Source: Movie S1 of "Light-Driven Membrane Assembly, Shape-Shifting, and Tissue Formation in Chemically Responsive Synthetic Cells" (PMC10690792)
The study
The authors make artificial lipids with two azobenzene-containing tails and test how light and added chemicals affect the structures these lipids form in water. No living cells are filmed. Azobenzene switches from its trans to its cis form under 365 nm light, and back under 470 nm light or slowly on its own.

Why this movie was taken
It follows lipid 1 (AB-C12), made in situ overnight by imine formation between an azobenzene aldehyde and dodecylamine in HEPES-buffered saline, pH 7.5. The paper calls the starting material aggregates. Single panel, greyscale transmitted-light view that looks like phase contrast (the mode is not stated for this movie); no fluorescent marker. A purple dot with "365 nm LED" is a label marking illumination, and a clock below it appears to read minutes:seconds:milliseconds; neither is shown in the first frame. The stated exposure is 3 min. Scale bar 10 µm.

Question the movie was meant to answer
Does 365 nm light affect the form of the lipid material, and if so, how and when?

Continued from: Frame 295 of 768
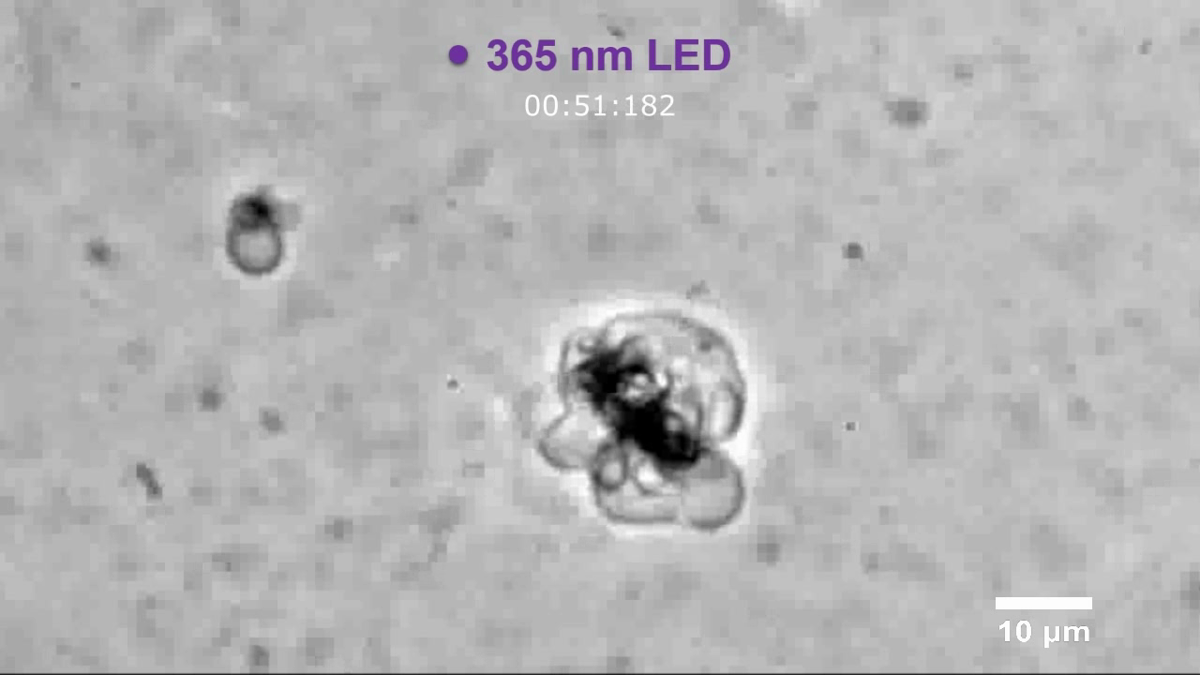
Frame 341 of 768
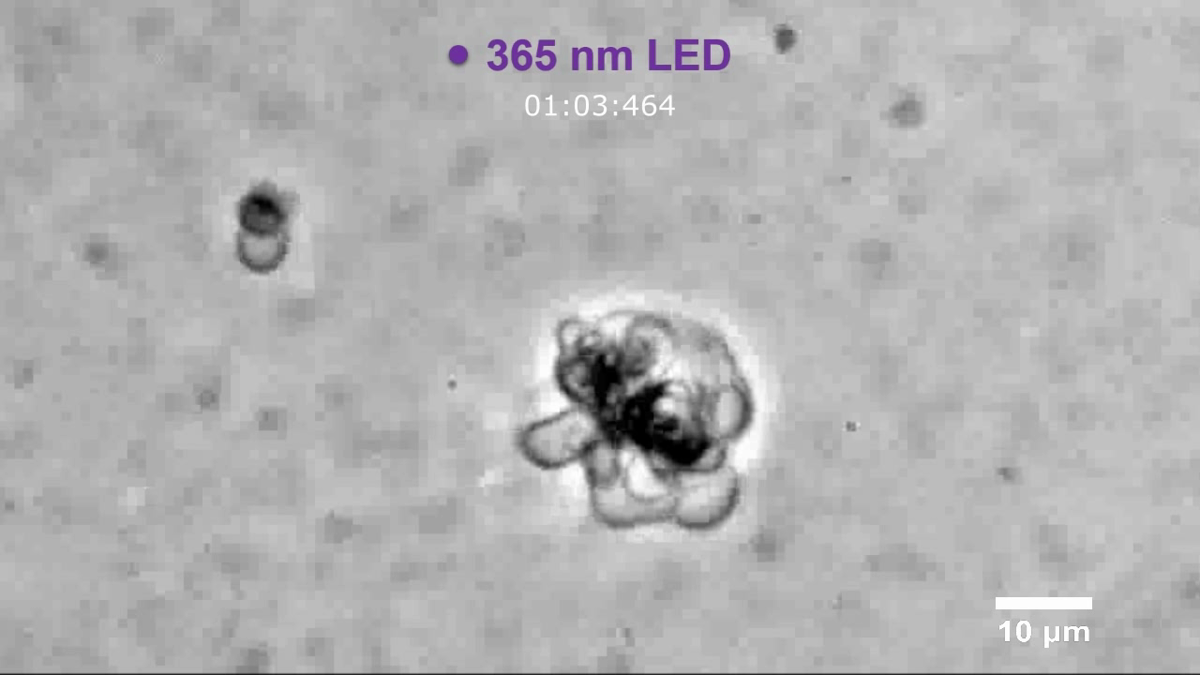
The lipid has shifted from rapid swelling to reshaping and budding, while the assembly grows only slightly, from about 22 to 24-25 µm, mainly where one lobe extends. That side lobe becomes a blunt, smooth-walled finger about 8 µm long by 63 s; it blurs at 60-61 s, so part of the change may be a return to focus. An elongated vesicle has more membrane than a sphere of its volume needs, so lipid delivery from the core, or the larger area usually occupied by cis tails, is probably outpacing water uptake. At the upper end, a small loop rounds into a distinct vesicle about 2-3 µm across between 57 and 61 s, and the dense lipid below it resolves into rounded compartments.

The dark core opens into two masses separated by a paler gap. Its total dark area does not fall, however, so the reservoir may be rearranging rather than being used up. In the smaller body, the irregular cap becomes a compact, dark sphere beside the pale vesicle, as softened lipid would, without clearly converting further. These last changes appear mostly after 61 s, when tilt or focus may also contribute, as may the corner lobe's apparent shrinkage behind a new inner arc.

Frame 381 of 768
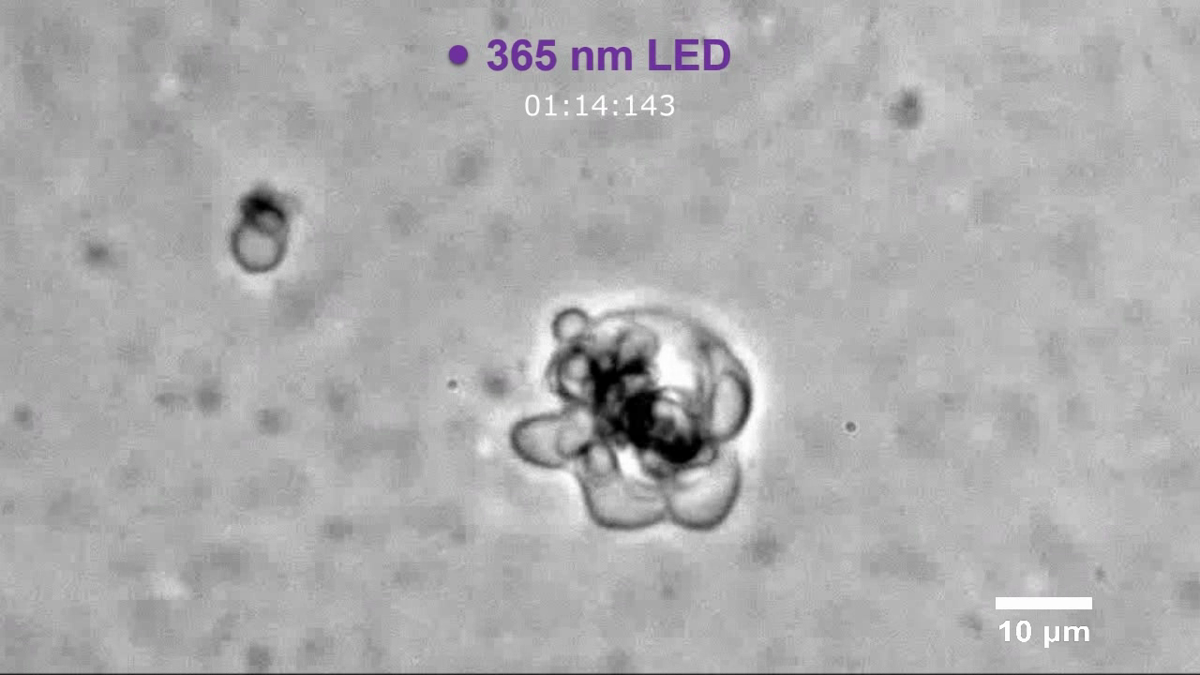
The lipid has entered a slower phase, in which existing vesicles fill out and round up while the assembly stays about 24-25 µm across. The two lower lobes become fuller and meet at a sharper cleft, as expected if they gain volume while keeping separate membranes. The corner lobe's recovery means its earlier apparent shrinkage was probably tilt or focus. The small upper vesicle progressively rounds and protrudes to about 3 µm, still touching its parent, so budding has not become release. The finger keeps its blunt shape and inner compartment, suggesting that its excess membrane area persists.

In the smaller body, the pale vesicle rounds to nearly 6 µm as the dark sphere gives way to an irregular cap above overlapping compartments. This weakens my view that the cap had stopped converting, although tilt could also expose the vesicle. The large dark core changes little: its remaining lipid is probably shaded or multilayered, making conversion slower. A particle passing the finger tip appears to be drifting rather than pinched off.

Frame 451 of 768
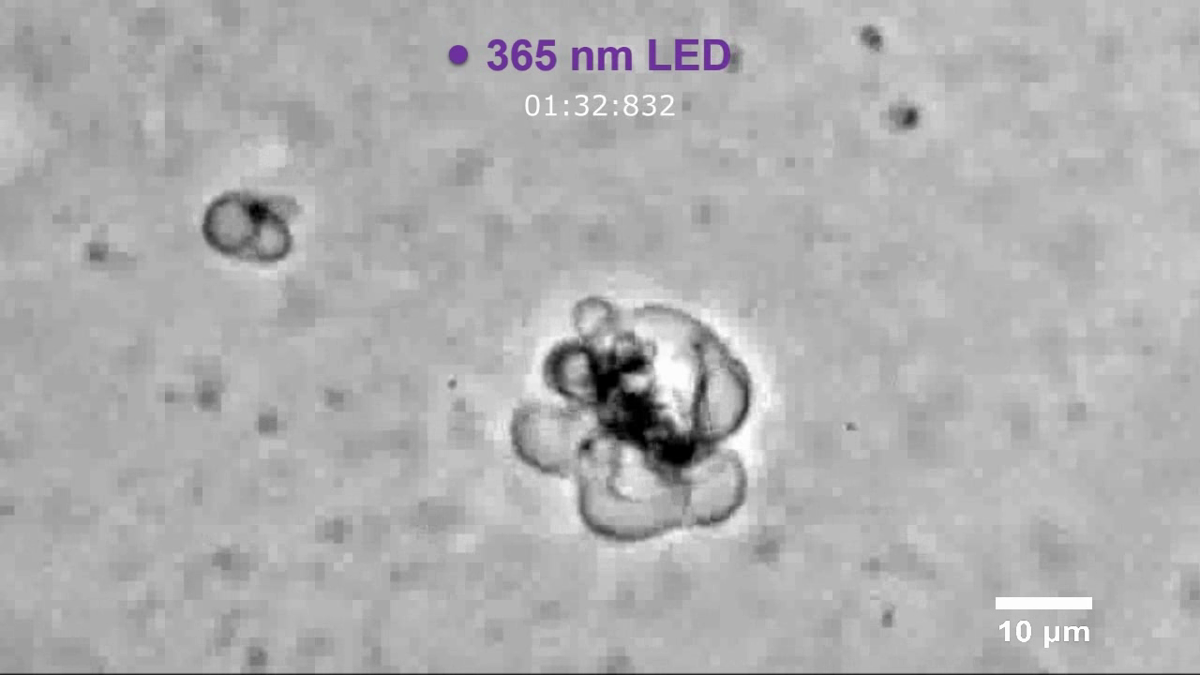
The lipid vesicles are still inflating and relaxing, and the smaller body's cap gives up more of its store. The finger stays elongated until about 86-87 s, then widens from about 5 to nearly 7 µm while shortening slightly, becoming a rounded lobe by 92.8 s. Water uptake would use up its excess membrane area, or membrane could flow back into the connected compartments; its elongation was therefore not lasting. A particle touching its tip at 87 s soon leaves and is probably incidental, as is a small ring-shaped one that touches the upper edge at 78-80 s and drifts off.

The small upper vesicle opens at its base between about 75.5 and 77 s and its wall spreads at once into a broad dome over the compartment below. The dome then narrows again, and by 90-93 s it is a rounded bud about 3-4 µm across. Its neck was therefore either open or easily reopened, and budding here looks reversible, as fluid membrane would allow. One lower lobe spreads against its neighbour and their cleft shallows, but a faint dividing wall argues against completed fusion.

The smaller body converts further: its dark cap resolves into a second clear vesicle about 4-5 µm wide, leaving a little dense lipid at the junction. The pair also rotates, which could hide some reservoir. The large core's dark area hardly changes, so its slight narrowing after 90 s may be tilt or focus.

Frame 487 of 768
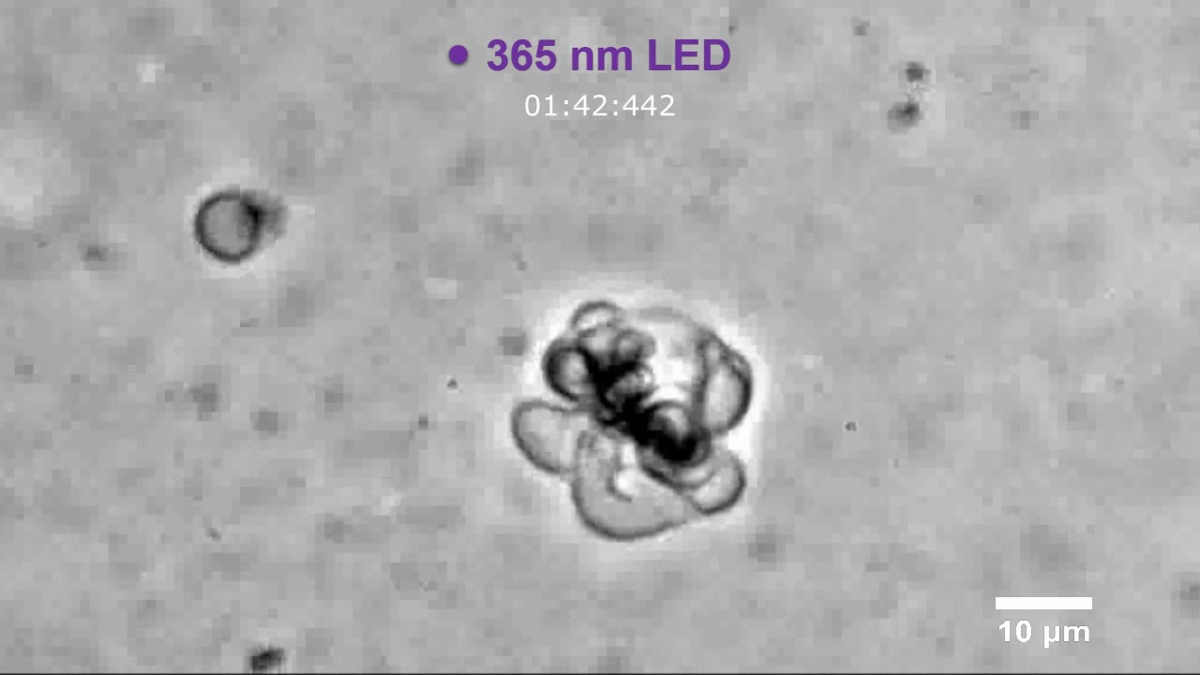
Neighbouring lipid vesicles are now joining, most clearly in the smaller body, where two become one. Its two clear vesicles still have a wall between them at 92.8 s. That wall pales and breaks by 93.4-93.9 s, one continuous outer contour replaces the two-lobed outline, and a fading patch is left inside. By 96 s a single vesicle about 7 µm across remains beside a hazy cap. The pair's total outline area stays near 50 µm² as it becomes rounder, which one vesicle rotating behind the other would not do. Fusion is therefore the best reading, although walls everywhere darken as focus changes just afterwards. Fluid, cis-rich bilayers that touch can merge and then round up to shed bending energy.

In the large assembly, a thick-walled body with a paler centre, about 5-6 µm across, emerges at the corner end of the core at 94-96 s and persists, perhaps multilayered lipid taking up water. The side lobe narrows again into a tilted oval by about 98 s and stays so, which weakens my idea that water uptake had used up its excess membrane. The wall between this lobe and the large lower lobe fades between about 100 and 101.4 s while the free wall next to it stays sharp, so these two may also be opening into each other, though their outlines still meet in a cleft. The small upper vesicle spreads into a broad cap on its parent. The corner lobe separates from its neighbour at 96 s, then touches it again by 102 s without joining.

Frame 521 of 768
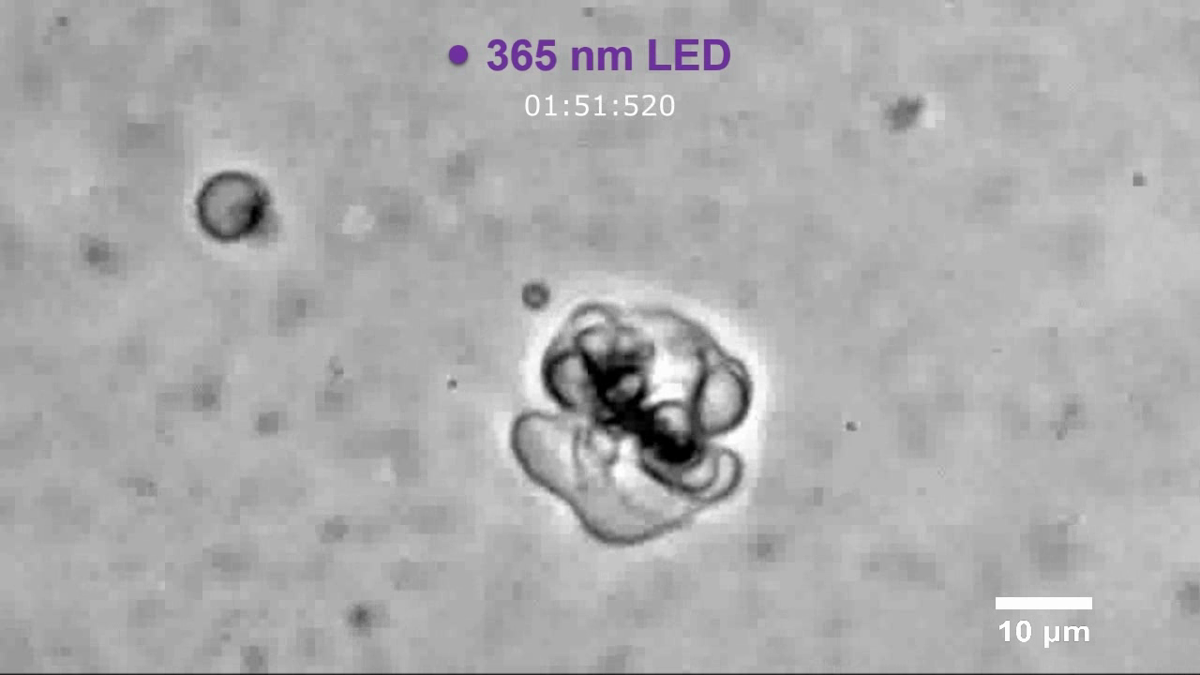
The lipid membranes now complete a probable second fusion: in the large assembly, the side lobe and the large lower lobe come to share one outer wall. The wall between them had already faded by about 101 s, and their outlines still meet in a cleft until about 105 s; by 107 s a single smooth wall runs across both, and it persists to 111.5 s. Fluid, cis-rich bilayers that touch can join and then pull a narrow neck open, because one broad contour bends less sharply than two lobes at a cleft. The order, dividing wall first and cleft afterwards, in fairly steady focus, favours fusion over tilt. From about 109 s, however, a faint inner arc reaching from the core becomes visible within the shared compartment; it could be part of the old wall or the edge of a nested vesicle, so the opening is not directly resolved.

The corner lobe stays separate and narrows into a curved finger, so contact alone does not ensure fusion. The dark core barely changes. In the smaller body, the cap draws in to a dark patch overlapping the vesicle, through rotation or further conversion. A ring-like particle about 2-3 µm across near the large assembly was already there out of focus, so it was not newly budded.

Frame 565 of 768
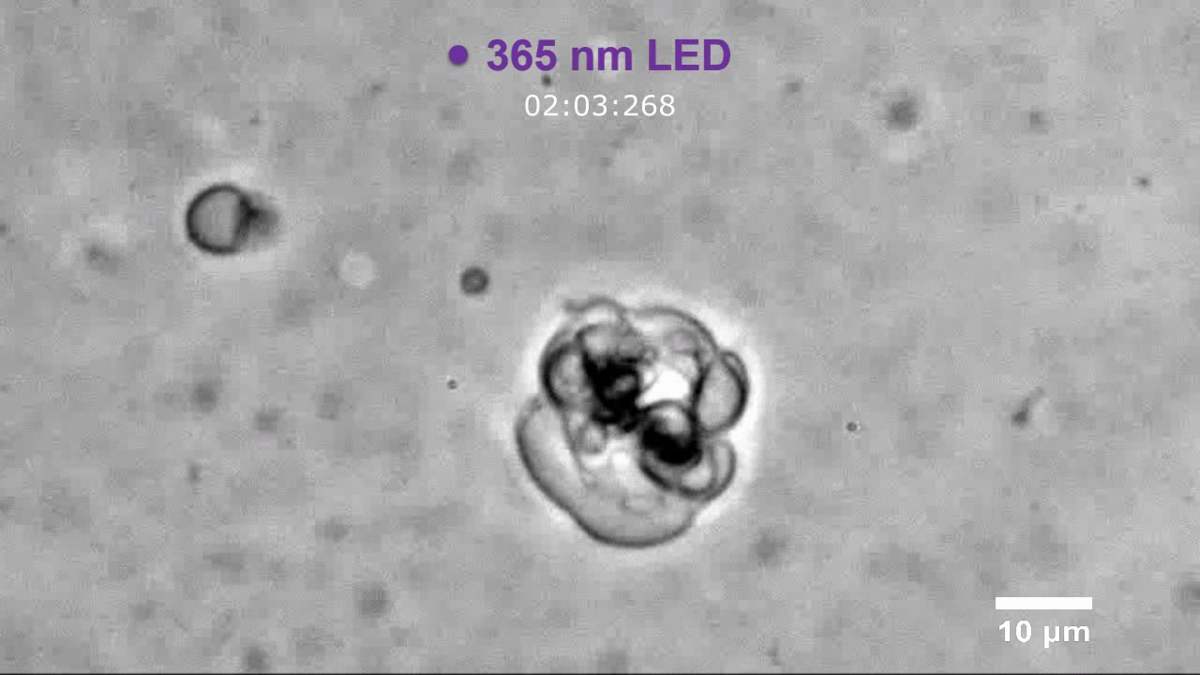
The lipid assembly is relaxing after the probable fusion, with the newly joined lower compartment rounding into one broad vesicle. Its outer wall still dips between the two former lobes at 111.5 s, straightens by about 116 s and bulges gently outward by 123 s, while the free tip of the old side lobe draws in against the compartment above. Fluid membrane lowers its bending energy this way, and the lasting single contour strengthens the fusion reading.

The faint inner arc does not rejoin the outer wall: at 113-117 s it hangs from the core as a strand with a free lower end, and by 119-123 s it runs as a line roughly parallel to the outer wall. Beside its root a small round profile 2-3 µm across becomes clear by 117 s, and a second small loop appears deeper in the compartment by about 121-123 s. Nested membrane explains these best, though a remnant of the old dividing wall folding back toward the core could contribute.

The corner finger shortens and curls against a thick-walled, dark-based body at the core's end. The core's two dark masses are joined by a thinner bridge, but their total dark area does not fall, so this looks like rearrangement more than loss. In the smaller body, the dark cap swings from overlapping the vesicle to its side, so rotation explains the earlier overlap better than conversion. The ring-like particle drifts away freely.

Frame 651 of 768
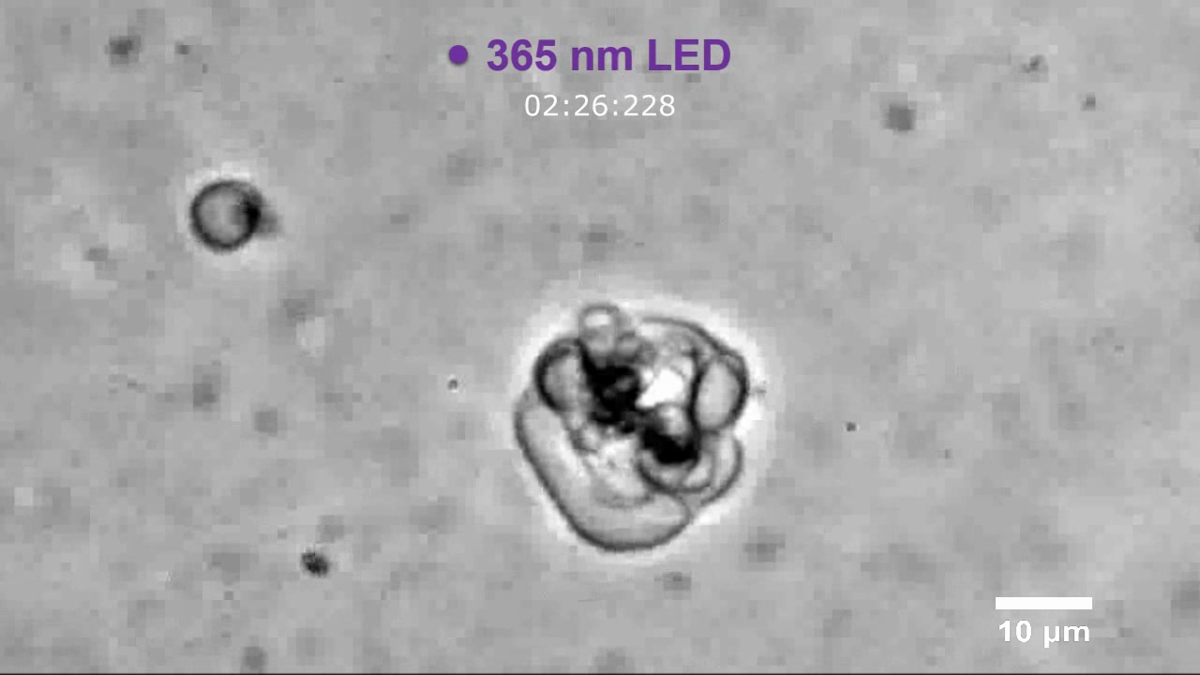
The lipid assembly has reached a slow remodelling phase, in which membrane is redistributed between attached vesicles with little net growth, its span holding near 24-26 µm. The upper cap, a low fold with a loose edge at 123 s, lifts into a bulge by about 131 s, then narrows at its base by 142-146 s into a round vesicle about 4 µm across, still attached. This second budding supports a flexible, reversible bud; excess area, perhaps still supplied by the core, probably drives it.

The fused lower compartment keeps one outer wall, strengthening the fusion reading. The small loop deep inside it loses its separate outline at about 134-135 s, where it meets a smooth inner boundary that is becoming clear and gives the compartment a crescent form. The loop has probably joined that boundary or left focus. The round profile beside the core keeps its outline throughout, so not all nested membrane is absorbed. The outer wall flattens along one side after 142 s, so rounding was not the endpoint.

The dark core scarcely changes despite continued light, consistent with a slowly converting reservoir. In the smaller body, the cap swings partly behind the vesicle again, probably by rotation.

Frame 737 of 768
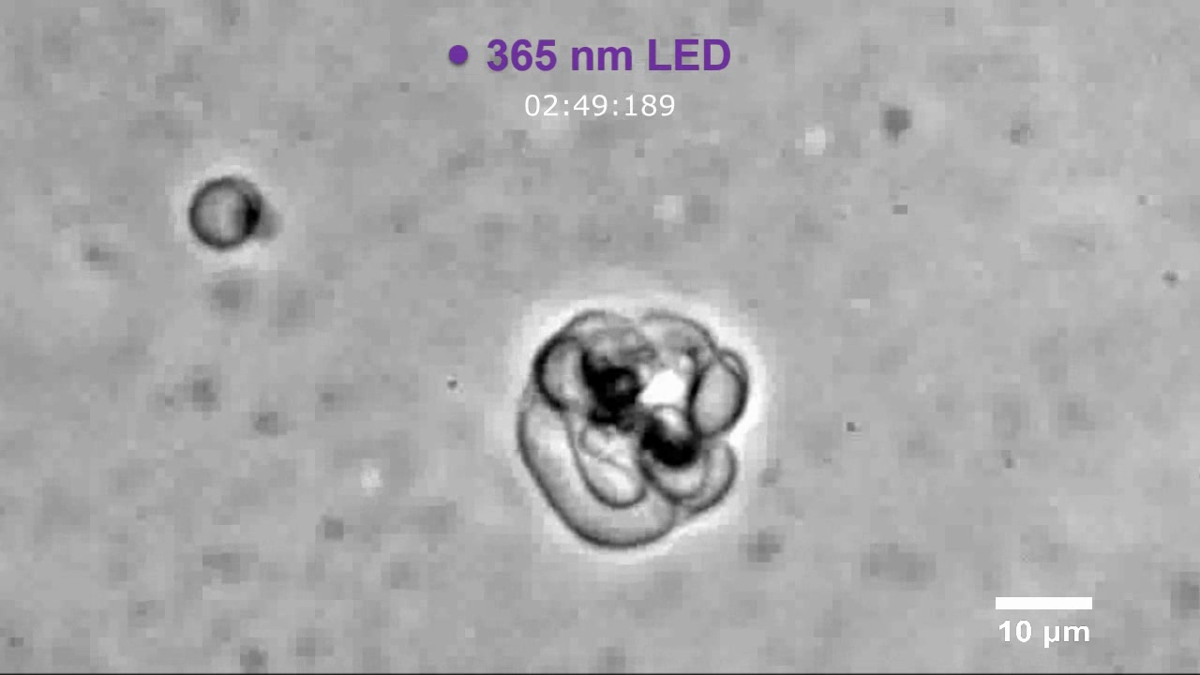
The lipid assembly keeps remodelling without net growth, its span steady near 24 µm. The second bud, still a round vesicle at about 150 s, sinks from about 154 s and by 169 s has spread into a broad cap flush with its neighbours. As with the first bud, the membrane returns to its parent instead of pinching off, which fits a fluid, connected bilayer with a little excess area to redistribute.

Inside the fused lower compartment, the inner boundary resolves into a smooth, U-shaped finger reaching from the core toward the outer wall. It is probably a nested vesicle or infolded membrane, so the crescent is the space around it; focus may sharpen it, but the shape builds over several seconds. The cleft beside the corner lobe deepens, showing that these two have still not fused.

The dark core persists as two masses, so nearly 3 min of 365 nm light has not visibly used up the reservoir. The smaller vesicle and its cap barely change, suggesting that this body is near a steady shape.

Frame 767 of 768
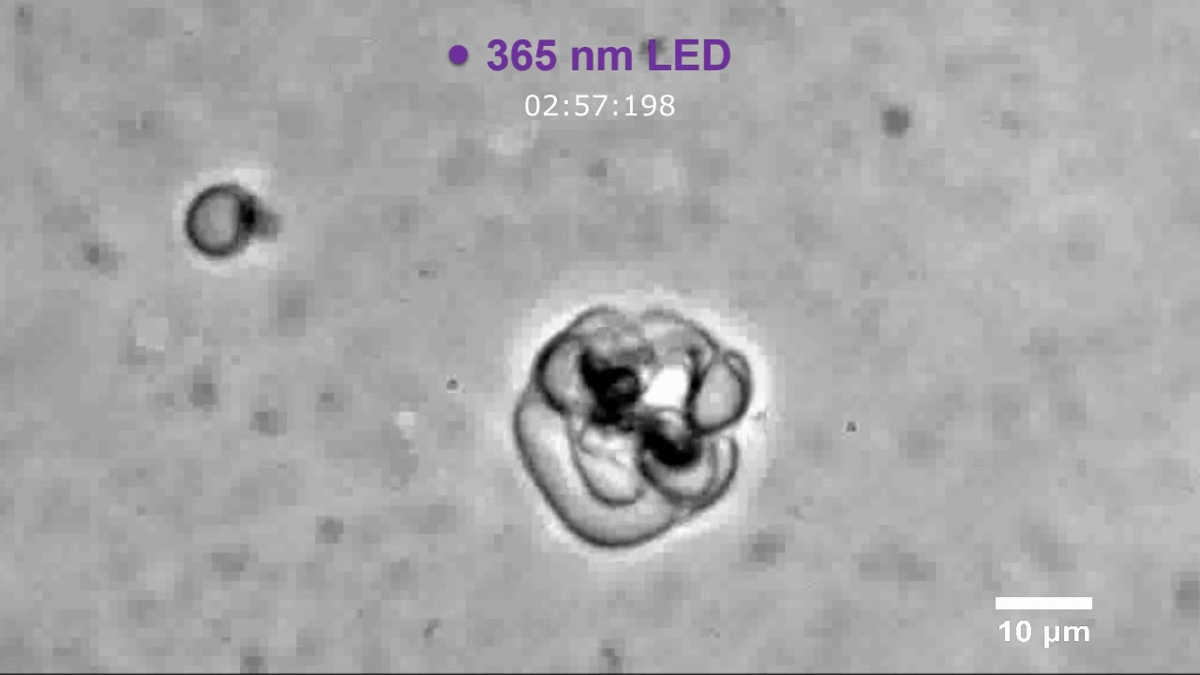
The lipid stays in its slow, near-steady state to the end of the exposure, with no new fusion, release or net growth. In the large assembly, the U-shaped inner finger persists, supporting a real nested or infolded membrane rather than a passing focus effect. The upper cap and neighbouring walls shift only slightly, as flexible attached membranes would, and both dark core masses remain. Their lipid may be shaded, tightly multilayered or limited by incomplete cis conversion; the movie cannot tell which. The smaller vesicle remains about 6-7 µm across while its cap shows slightly more at the side, probably through rotation.

Over nearly 3 min, compact aggregates first contracted, then opened into vesicles within about 25-50 s, and afterwards mainly remodelled. Two separate bodies began this course within a few seconds of each other, so light is the likely trigger, probably through cis tails loosening the packing. The dark baseline is shorter than the lag itself, and heating is unmeasured, so that mechanism remains inferred.

